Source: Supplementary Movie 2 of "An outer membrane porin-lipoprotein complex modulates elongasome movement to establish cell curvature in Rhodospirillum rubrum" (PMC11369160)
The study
The authors ask how the curved photosynthetic bacterium Rhodospirillum rubrum gets its cell shape. They study PapS, an abundant lipoprotein with a predicted peptidoglycan-binding domain, which earlier work found in a complex with two outer-membrane porins. They use gene deletions, fluorescent fusions, super-resolution imaging and single-particle tracking.

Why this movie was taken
It is part of the basic description of where PapS is found in the cell and how its localization behaves over the cell cycle. Live cells (strain SP02) carry, in place of the native papS gene, a version encoding PapS fused to the green fluorescent protein mNeonGreen. The fusion is shown in cyan, so brighter cyan means more PapS-mNeonGreen. Exponentially growing cells were placed on 1% agarose nutrient pads, with no drug treatment mentioned. There is a single fluorescence panel, probably widefield (the microscope type is not stated for this movie). Images were taken every 10 min; the printed clock (h:min) runs from 00:00 to 10:40 h. Scale bar 5 µm.

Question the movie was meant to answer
Where in the cell is the PapS-mNeonGreen signal, and does its distribution change, and how, as cells grow and divide?

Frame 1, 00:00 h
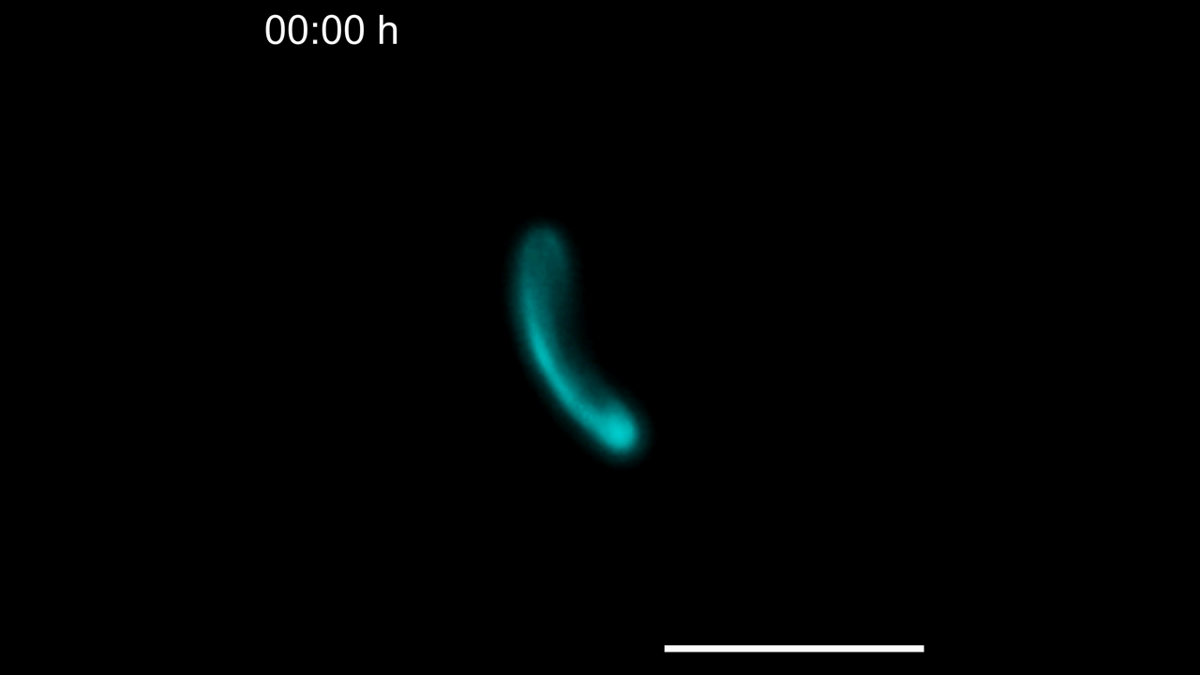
Rhodospirillum rubrum is a Gram-negative bacterium whose curved, helical form is held by its peptidoglycan wall, which lies in the periplasm between the inner and outer membranes. In other curved bacteria, bending arises when one flank gains more wall than the opposite flank, often guided by a scaffold on one side. PapS is a candidate for such a role: as a lipoprotein it is probably anchored by its lipid in the outer membrane, where its porin partners sit, while its predicted binding domain could grip the peptidoglycan. The movie asks whether PapS keeps a fixed address as the envelope elongates and is split between daughters.

This single cell, about 5 µm long, shows no division constriction. PapS-mNeonGreen is already strongly polarized in two ways. It forms a continuous band along the outer, convex flank, while the inner flank is much dimmer, and it accumulates most at one pole. The band fades toward the other pole, where only weak signal remains. A freely diffusing envelope protein would spread around the whole periphery, so PapS is probably retained on the outer curve. The dim pole may be the newer one, not yet filled since the last division, but one frame cannot establish pole age or whether PapS causes the curvature or follows it.

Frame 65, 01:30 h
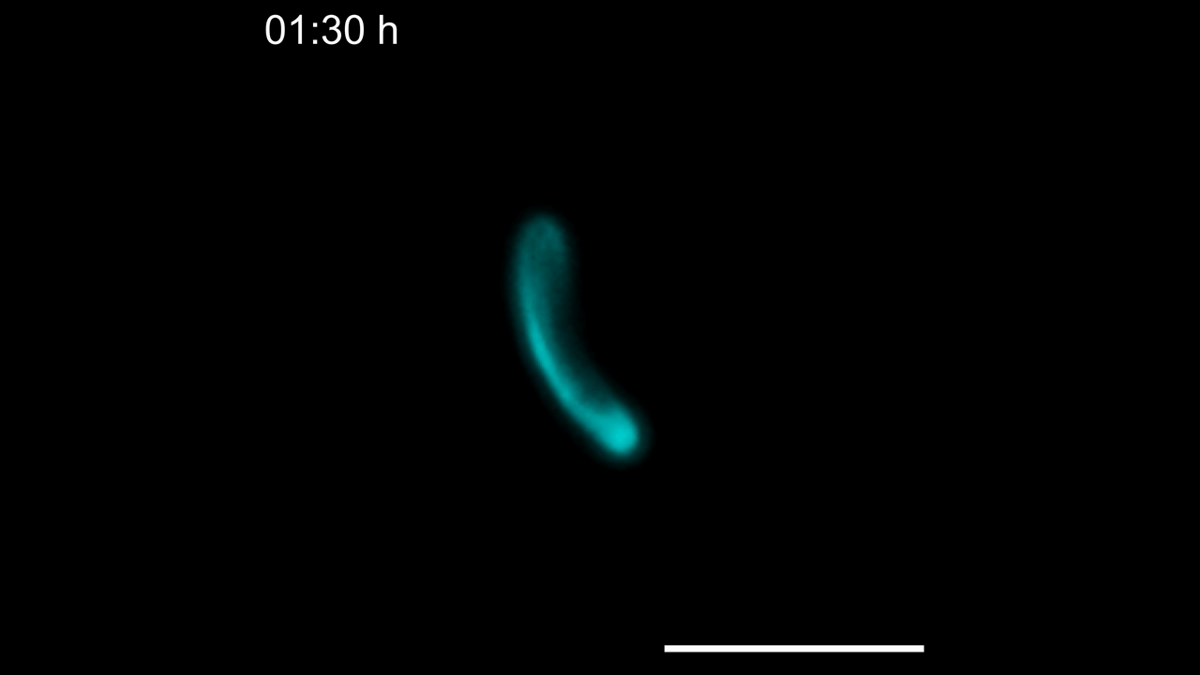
The cell is elongating slowly while PapS keeps its place. Over 90 min it lengthens by roughly 5%, mostly seen as the dim pole advancing while the PapS-rich pole barely moves. That could mean wall is being added nearer the dim end, or simply that the bright end is held more firmly by the pad; without a marker for new wall, the growth zone cannot be located. The curve is preserved and no constriction appears, so the cell is still in an elongation phase.

PapS-mNeonGreen remains banded along the outer curve and concentrated at the same pole, and the advancing pole has not visibly filled. Free diffusion would probably even out such a pattern well within this time, so its persistence strengthens the case for retention, perhaps through peptidoglycan or the porin partners. The movie cannot tell whether individual molecules stay put or exchange within a stable zone.

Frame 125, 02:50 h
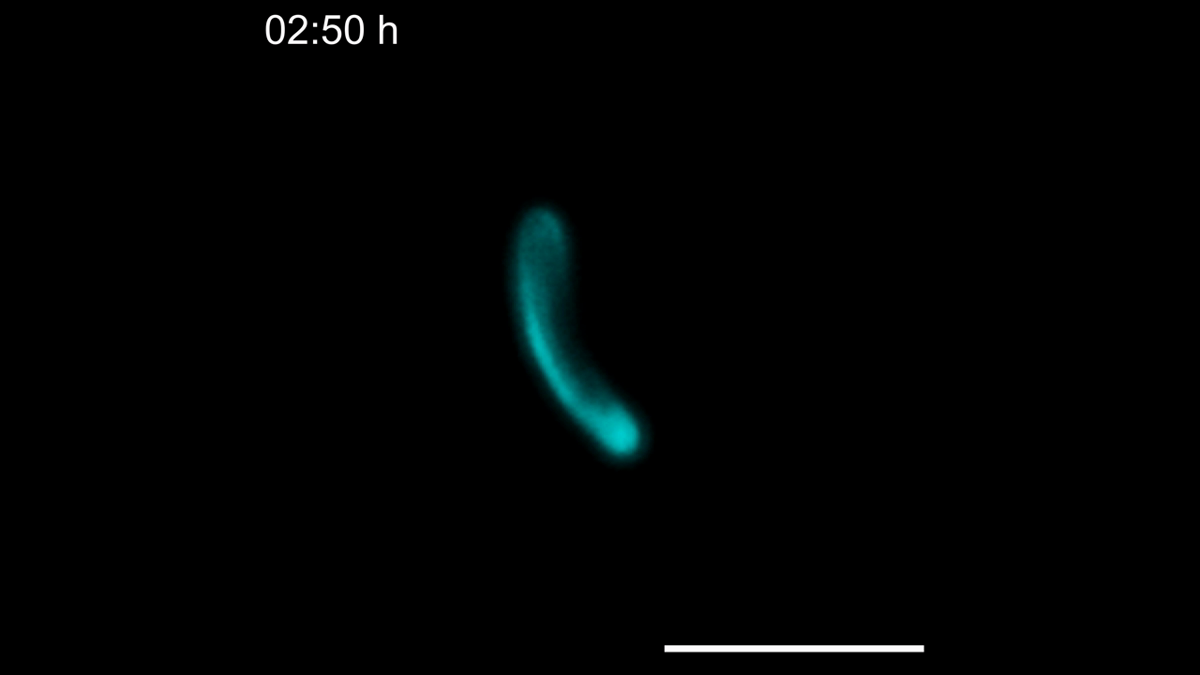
The cell is still elongating, but only just: it gains roughly 3% over 80 min, again mainly by the PapS-poor pole advancing, with no constriction. That is very slow for a cell taken from exponential culture, so it is probably still adjusting to the pad or stressed by imaging. The earlier caution still applies: one-sided advance does not locate the growth zone.

PapS-mNeonGreen keeps its outer-curve band and bright pole, but the advancing pole is beginning to gain PapS. A faint patch builds slowly at its tip, on the side facing away from the band, and is now about 15% brighter than the stretch just behind it; at the start the two were equal. The band is no sharper than before, so better focus is an unlikely cause. Newly made PapS is probably being held at the tip, though existing PapS moving there fits too.

The asymmetry between poles is still strong after nearly three hours. Because so little envelope has been added, the cell has hardly tested how PapS populates new surface. Faster growth and a division would be more informative.

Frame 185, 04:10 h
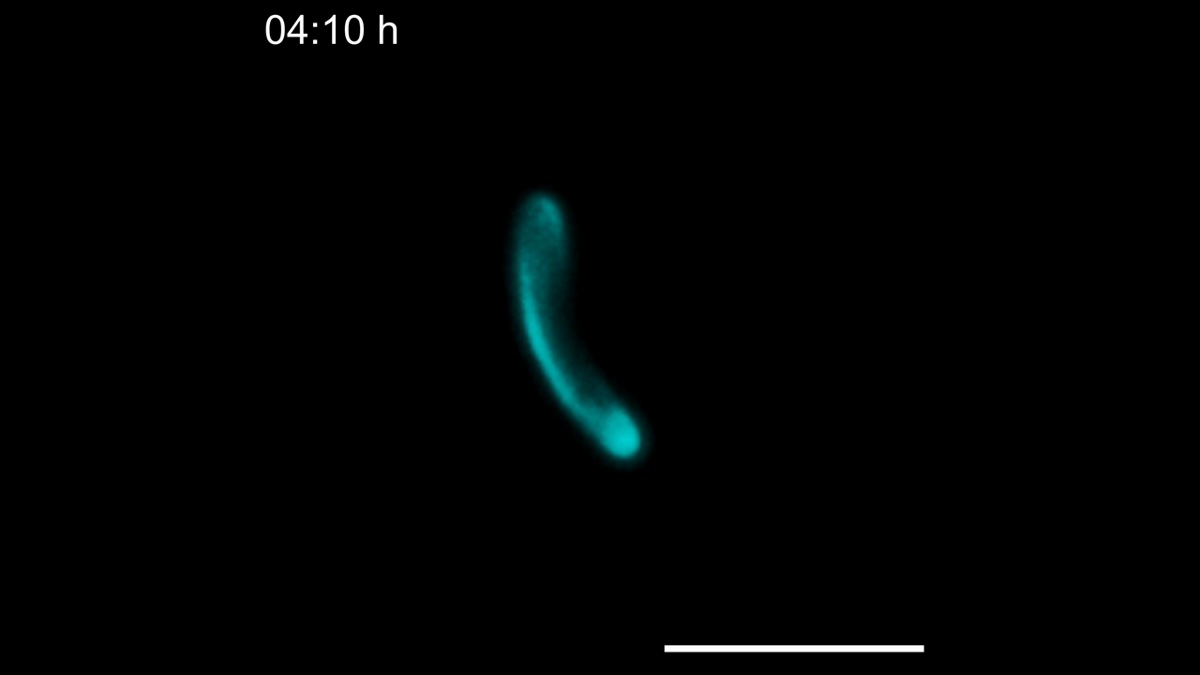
The cell's elongation has picked up modestly, with a gain of roughly 5-6% over 80 min, much of it in the last 20. The PapS-poor pole again makes most of the advance. No constriction is visible, so any preparation for division remains hidden in this channel.

PapS at the dim pole is now becoming a distinct streak. The faint tip patch kept gaining slowly, to about a third brighter than the stretch behind it by 04:00, then stood out abruptly, at about 1.5 times that stretch, by 04:10. The slow part probably reflects newly made PapS being retained at a maturing pole, or existing PapS redistributing there. The last jump coincides with a crisper band, so better focus may account for much of it. The streak runs around the tip and along the adjoining side, across the cell from the main band, perhaps because a helical track crosses sides in projection.

The outer-curve band and the strong cap at the other pole persist, so PapS asymmetry is preserved while the envelope grows.

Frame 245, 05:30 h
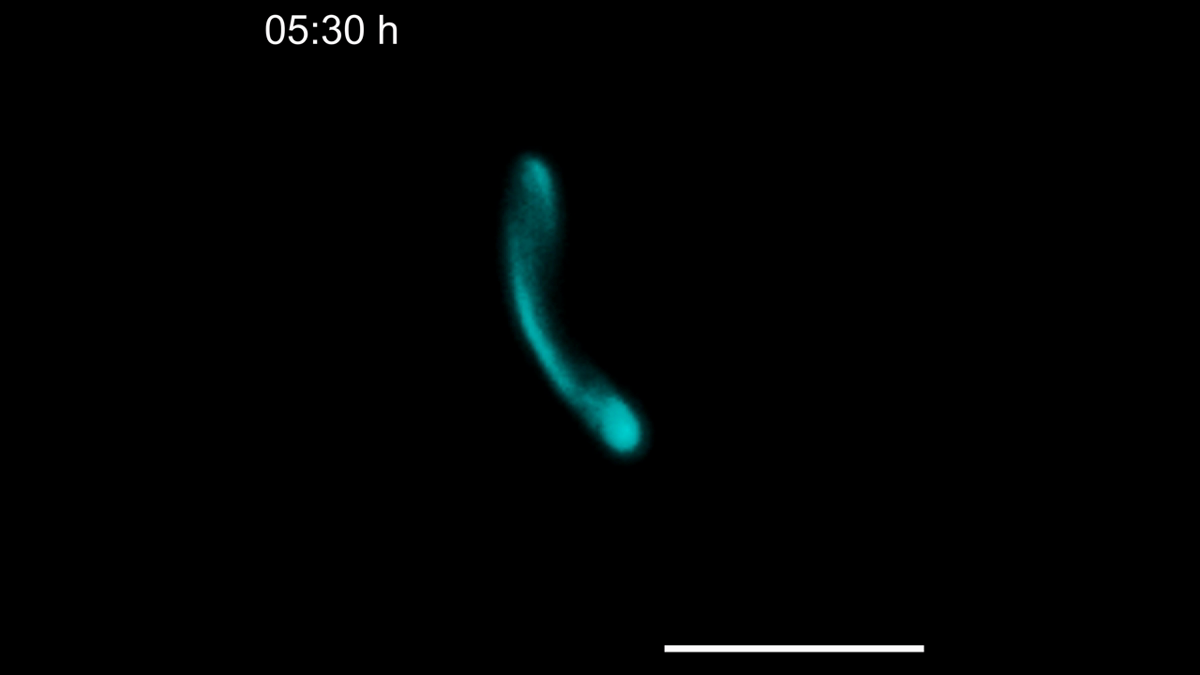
The cell has entered its fastest growth so far, lengthening by about 12% over 80 min, roughly double the previous interval and quicker in the second half. This suggests it has recovered from an early lag on the pad. The PapS-poor pole still makes nearly all the advance, and no constriction is visible.

PapS-mNeonGreen has not spread evenly with the added length. The bright part of the outer-curve band has not extended toward the advancing pole, so the dim, diffuse stretch between it and the tip streak has roughly doubled in length. One reading is that new envelope is being inserted there and acquires PapS only later; band material thinning as that region stretches is another.

The streak at the advancing tip has persisted and brightened, from about 1.5 to 2 times the stretch behind it, while the main band is no crisper, so focus now explains it less well. The tip segment also leans slightly the opposite way, giving the cell a faint S shape. The streak may therefore lie on the local outer curve of a helix, rather than on a truly inner flank.

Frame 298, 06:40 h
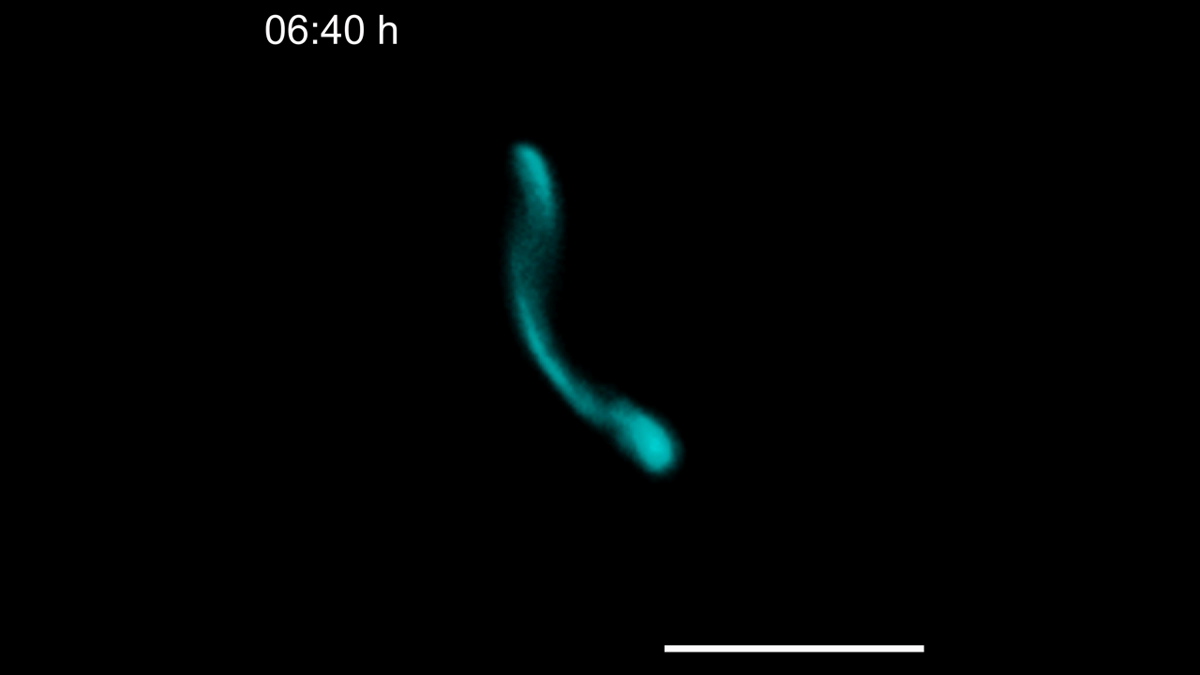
The cell keeps elongating fast, gaining roughly 12-15% in 70 min, and its helical form is becoming easier to see. Both end segments now bend opposite to the middle. PapS-mNeonGreen changes sides with them: the streak at the once-dim pole has lengthened and brightened along that segment's convex flank, the central band stays on its own convex flank, and near the PapS-rich pole signal crosses toward the opposite side. This strengthens the idea of PapS following the outer curve of a helix, although a rolling or lifting cell could exaggerate the S shape.

The PapS-rich pole now makes most of the advance, especially in the last 20 min. This weakens the earlier suggestion of growth near the dim end; changing grip on the pad may decide which pole moves.

PapS at the newer-looking pole is probably accumulating through new synthesis and local retention, while a dim zone persists between streak and band. The narrow neck beside the cap coincides with the crossover, so it is not evidence of division.

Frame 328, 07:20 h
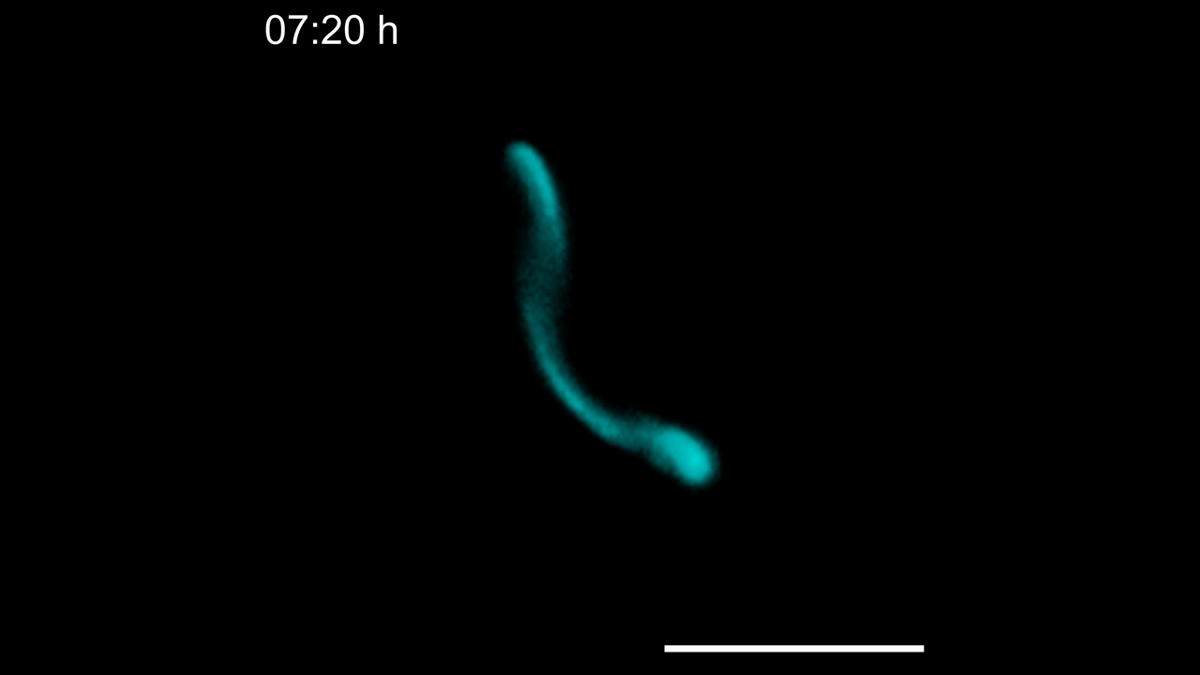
The cell is growing at its quickest pace so far, lengthening by roughly 10-12% in 40 min, but much of the added helical surface is still poor in PapS. The convex-flank streak at the once-dim pole does gain ground, reaching about 0.4 µm further down the cell, while that pole stays almost still and the PapS-rich pole makes nearly all the advance. The streak therefore extends without tip movement, which fits elongation deeper in the cell body combined with PapS being added or retained there, though neither process is tagged directly.

The dim zone between streak and central band widens more than the streak grows, from about 1.7 to 2.6 µm, as the near end of the band fades. Its dimmest part is now about a third of the way along the cell. PapS signal changes flank here, so the gap could be partly a crossover facing up or down and out of focus, or a stretch of young envelope still poor in PapS. It could also precede division, but the cell is not visibly constricted there.

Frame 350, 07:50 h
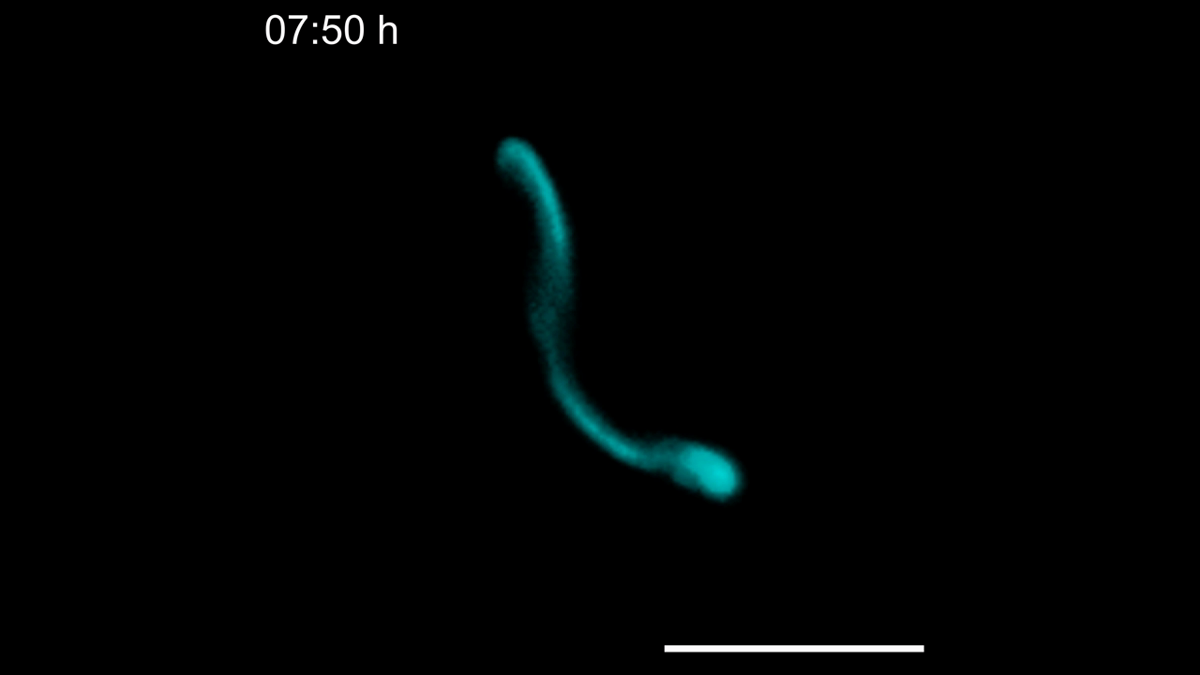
The cell keeps growing fast, lengthening by roughly 8-10% in 30 min, and PapS reaches only part of the added envelope. The outer-curve streak from the once-dim pole has extended by about another 0.6 µm, and the crossover zone now lies nearer mid-cell. Its distance to the PapS-rich pole has grown only slightly, so more of the extra length appears on the streak's side. PapS is probably being added and retained there, but slight rolling of the helix would also shift where the signal changes flank. The central band's bright stretch has shortened by about a quarter of a micrometre, which fits either rolling or thinning by growth, and the dim zone between streak and band has widened again, to nearly 3 µm.

At the band's end of this zone, near mid-cell, the PapS outline has gradually developed a shoulder and narrowed over the interval. This could be an early constriction. However, PapS marks mainly one flank, so the opposite edge may simply be too dim to see, and division remains unproven. The PapS-rich cap persists.

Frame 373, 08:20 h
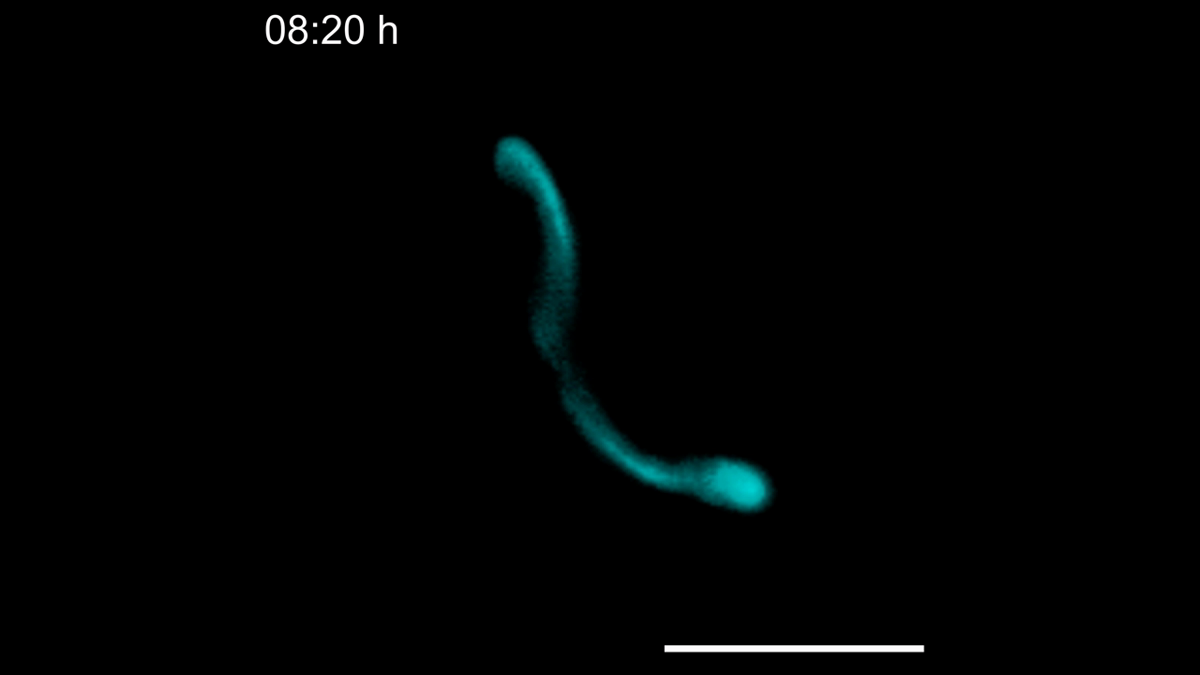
The cell now appears to be dividing. The shoulder near mid-cell has deepened steadily over 30 min into a narrow, very dim neck, about halfway between the poles, while total length grew by another 7% or so. Progressive narrowing on both flanks at this position fits constriction better than a helical crossover alone, although tilt may exaggerate the darkness. In other Gram-negative bacteria, an FtsZ-based ring directs wall synthesis at this site while the envelope folds inward. A faint link remains, so separation cannot be claimed.

PapS-mNeonGreen is not gathering at the neck. The central band's end beside it has faded, while the streak, the rest of the band and the polar cap persist. Septal envelope is probably being laid down faster than PapS populates it, diluting local signal; exclusion from the division site is also possible. The prospective new poles are thus PapS-poor, which supports the earlier guess that the originally dim pole was the younger one.

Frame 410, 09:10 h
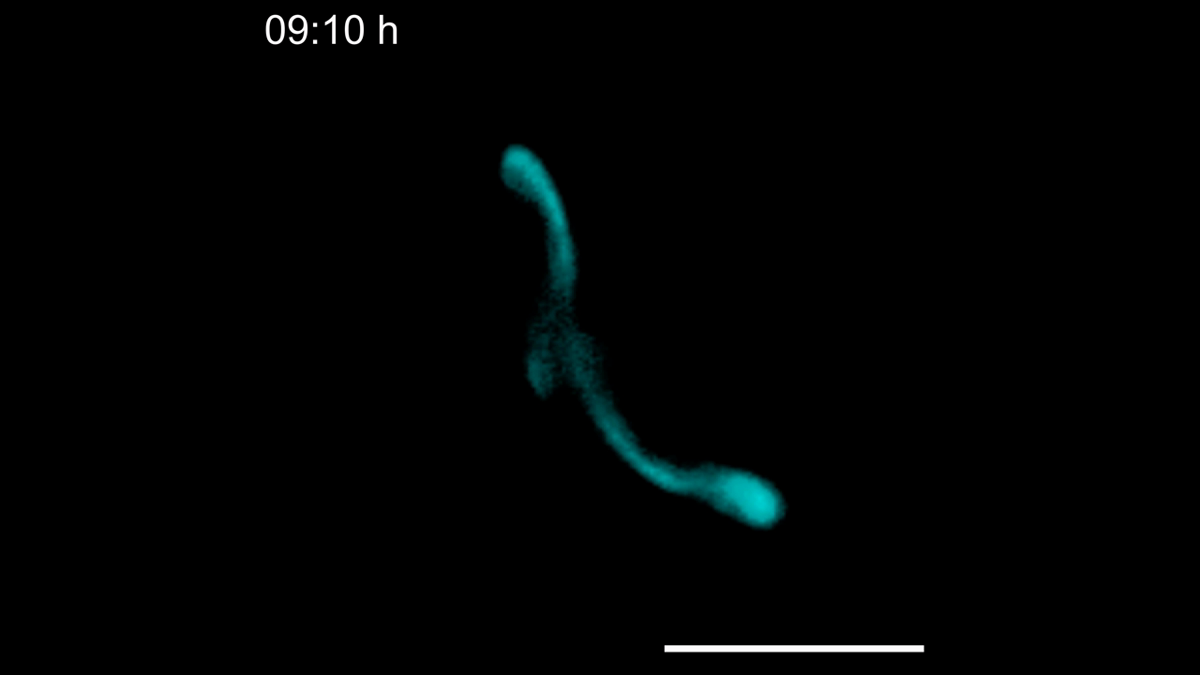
The cell has completed division. The mid-cell neck gives way to two offset tips within about 20 to 30 min, and by 08:50 they lie side by side. They then slide past each other until they overlap by roughly 1 µm. Ends still joined end to end could not do this, so the envelopes have separated, and the remaining haze between them is probably overlapping blur. Growth continues in both daughters, and with their outer ends partly held by the pad, elongation probably pushes the new poles past each other.

Each daughter inherits the outer-curve band and an older pole with more PapS-mNeonGreen, while its new pole is dim. This repeats the polarity of the starting cell and suggests that PapS fills poles slowly after division. Inheritance is unequal, since only one daughter has the very bright cap. The other has a faint streak on the flank of its new pole facing away from its sister, at least partly inherited from the pre-division shoulder, while the region behind it has dimmed, through growth dilution or tilt.

